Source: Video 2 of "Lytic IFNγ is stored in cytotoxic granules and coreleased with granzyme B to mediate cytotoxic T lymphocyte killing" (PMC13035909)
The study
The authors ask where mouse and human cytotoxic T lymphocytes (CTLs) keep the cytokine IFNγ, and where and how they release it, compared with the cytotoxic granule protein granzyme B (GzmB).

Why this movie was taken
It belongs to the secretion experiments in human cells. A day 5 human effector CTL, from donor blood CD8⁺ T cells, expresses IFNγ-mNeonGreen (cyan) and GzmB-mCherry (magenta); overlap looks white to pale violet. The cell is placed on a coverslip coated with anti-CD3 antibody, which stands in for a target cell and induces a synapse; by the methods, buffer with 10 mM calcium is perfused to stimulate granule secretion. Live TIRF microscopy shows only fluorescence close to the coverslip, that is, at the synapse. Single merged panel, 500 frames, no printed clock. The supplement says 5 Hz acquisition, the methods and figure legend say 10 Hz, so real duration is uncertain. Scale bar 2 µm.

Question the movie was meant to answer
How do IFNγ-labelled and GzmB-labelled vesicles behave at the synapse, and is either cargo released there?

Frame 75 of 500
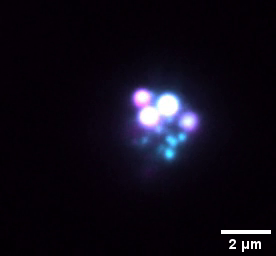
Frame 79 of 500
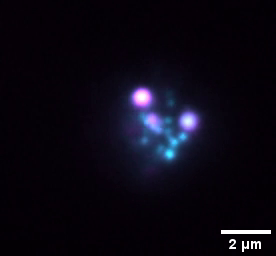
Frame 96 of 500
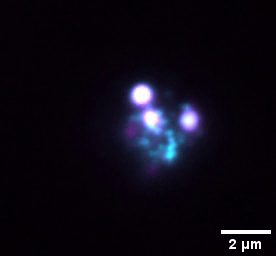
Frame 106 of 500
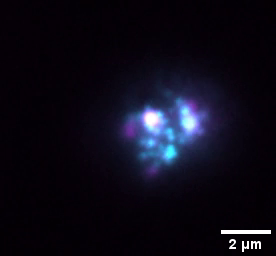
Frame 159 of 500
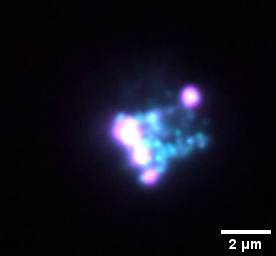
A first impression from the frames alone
Granules gain IFNγ signal for several frames before emptying, then lose IFNγ about one frame before GzmB. Seen: before most releases the IFNγ-mNeonGreen signal rises and forms a rim for about 3-7 frames without displacement. At 76/77, 97/98 and 209/210 IFNγ is then lost while GzmB remains for about one more frame. Established: mNeonGreen dims in acid and mCherry is nearly pH-insensitive, and GzmB binds the serglycin matrix. Inference: a narrow, long-lived pore may neutralise the lumen before it dilates, so IFNγ leaves freely while GzmB dissolves from the matrix. This would make one granule deliver cytokine and protease with different kinetics. Sequential channel imaging or saturation could mimic the lag.

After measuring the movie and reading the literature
Killer-cell granules brighten just before they empty
In one human killer T cell, the green tag on interferon gamma brightened more than the granzyme B tag just before granules emptied (six of six as recorded, four of six after a strict timing correction, cause untested), while the apparent one-frame head start of interferon gamma is best explained by the microscope recording the two colours one after the other.

What could not be tested comes first. No pH sensor, extracellular dye, simultaneous two-camera recording or raw data is available, so neither neutralisation nor a fusion pore is shown. There is one human and one mouse cell, in compressed, saturated video.

A killer T cell granule carries IFNγ and granzyme B. The first reader saw IFNγ brighten before release and leave one frame before granzyme B. Both appear in the pixels, for different reasons.

The brightening favours the IFNγ tag. As recorded, the IFNγ/GzmB ratio rose 1.23-1.67 fold before six of six releases. All exceeded the 95th percentile of non-fusing granules matched for GzmB change, and five the 99th. This does not survive every check. If IFNγ is shifted a full frame, more than the likely channel offset, four of six remain above the 95th percentile; D vanishes, B falls into the null, and E stays at 1.64. GzmB itself rose 1.16-1.38 fold in four events, so approach to the glass contributes. The mouse movie, with IFNγ on pH-resistant mCherry, shows no excess beyond its null in four releases, but that null is too wide for a strong control; one event even leans to IFNγ (1.13). Acid neutralisation remains the best reading: mCherry does not respond to it, and insulin granules show the same 'flash' before cargo loss through a narrow pore. That is inference.

The lead is best explained by acquisition. Three of six human releases show it, none is reversed. IFNγ also leads in two of four mouse releases with tags swapped, which alone would suggest biology. But granules that are not fusing carry the same offset in both movies: GzmB changes appear one frame index later, as expected if GzmB is exposed first. Methods name one camera, a multi-band cube and 100 ms at 10 Hz; alternation would give the supplement's 5 Hz. Fusion between exposures then leaves a GzmB disc beside an IFNγ cloud. Alternation and order are inferred, and a true lead below half a frame is not excluded.

The paper calls the loss synchronous, yet Fig. 5A shows the disc outlasting IFNγ and Fig. 5B plots the rise; neither is discussed in the passages read. Fig. 4 and the supplementary legends add no kinetics. The nearest CTL result is a one-frame brightening of GzmB-mCherry, which cannot be pH; a review states only full fusion was reported in CTL.

Verdict: a probable, modest, tag-selective rise of a kind known in endocrine cells, cause untested. Different release kinetics of the two cargoes are not supported.

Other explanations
Lag:
(a) IFNγ truly leaves before matrix-bound GzmB (about 7% as main cause). For: IFNγ leads in both movies despite swapped tags. Against: same offset in non-fusing granules; 3/6 human and 2/4 mouse fusions show none; mTFP in the knock-in is largely cleaved from GzmB, so the mouse lag would not report matrix binding. A true lead under half a frame is not excluded.
(b) Saturation hides GzmB loss (about 3%). Against: the unsaturated GzmB wing is still high at 76 and 97.

Rise:
(c) Approach to the glass or flattening (about 25% as main cause). For: GzmB rises in A, B, C, E; 488 nm evanescent field is shallower (established), favouring the green tag; brightening non-fusing granules can reach ratio 1.29-1.53. Against: median null ratio is 0.98-1.00 at all human GzmB rises, and F shows no GzmB rise.
(d) Channel offset exaggerates it. Shown to matter: explains all of D and perhaps B, not E.
(e) Proton loss before pore opening (about 15%, part of the neutralisation estimate). Untested.
(f) Dequenching by swelling (about 5%). Untested.
(g) Released cloud or a neighbour's light in the wing, most likely for A, B and C. The ring outside A, C and E brightens in the last frames; not separated from halo.

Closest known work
Nearest: PMC6557626 (opened). Insulin granules show a 'flash' of pH-sensitive cargo, lasting up to seconds, before cargo loss, read as proton flux through a restricted pore. Same: order, shape, reading. Differs: cell type, cargo, and the pore was manipulated there. Left as new: the same kind of trace for IFNγ in human CTL granules, in one cell.
PMC4474633 (opened): pH-sensitive tags flash at fusion; mCherry is unchanged by neutralisation.
PMC4546685 (opened): human CTL, GzmB-mCherry, brief brightening for one frame before disappearance. Same cell type and tag; this mCherry brightening cannot be pH, which supports rival (c) in part.
PMC10233144 (opened): review; only full fusion reported in CTL until then, kiss-and-run in NK cells; slow pore dilation offered for 20% of synaptobrevin2-pHuji events.
PMC8873490 (opened): same microscope, two-colour TIRF; channel order not stated in passages read.
PMC7375811 (opened): GzmB-mTFP is cleaved inside granules.
PMC7930027 (abstract only): pH-sensitive red tag for docking and fusion.

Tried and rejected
Gaussian fits to saturated granules hit bounds for A, B and sometimes D and are not relied on. The first null (305 windows, 99th percentile 1.12) was mostly stable granules, so too easy; replaced by a null matched for GzmB change. The swapped-tag movie looked like true IFNγ-first release because order followed cargo; the non-fusing timing test rejected that. The mouse lack of a selective rise was first taken as a strong control; its wide null makes it weak. A diffuse IFNγ leak during the rise is undecided. Automatic drop detection also catches moving vesicles and was not used to count fusions.

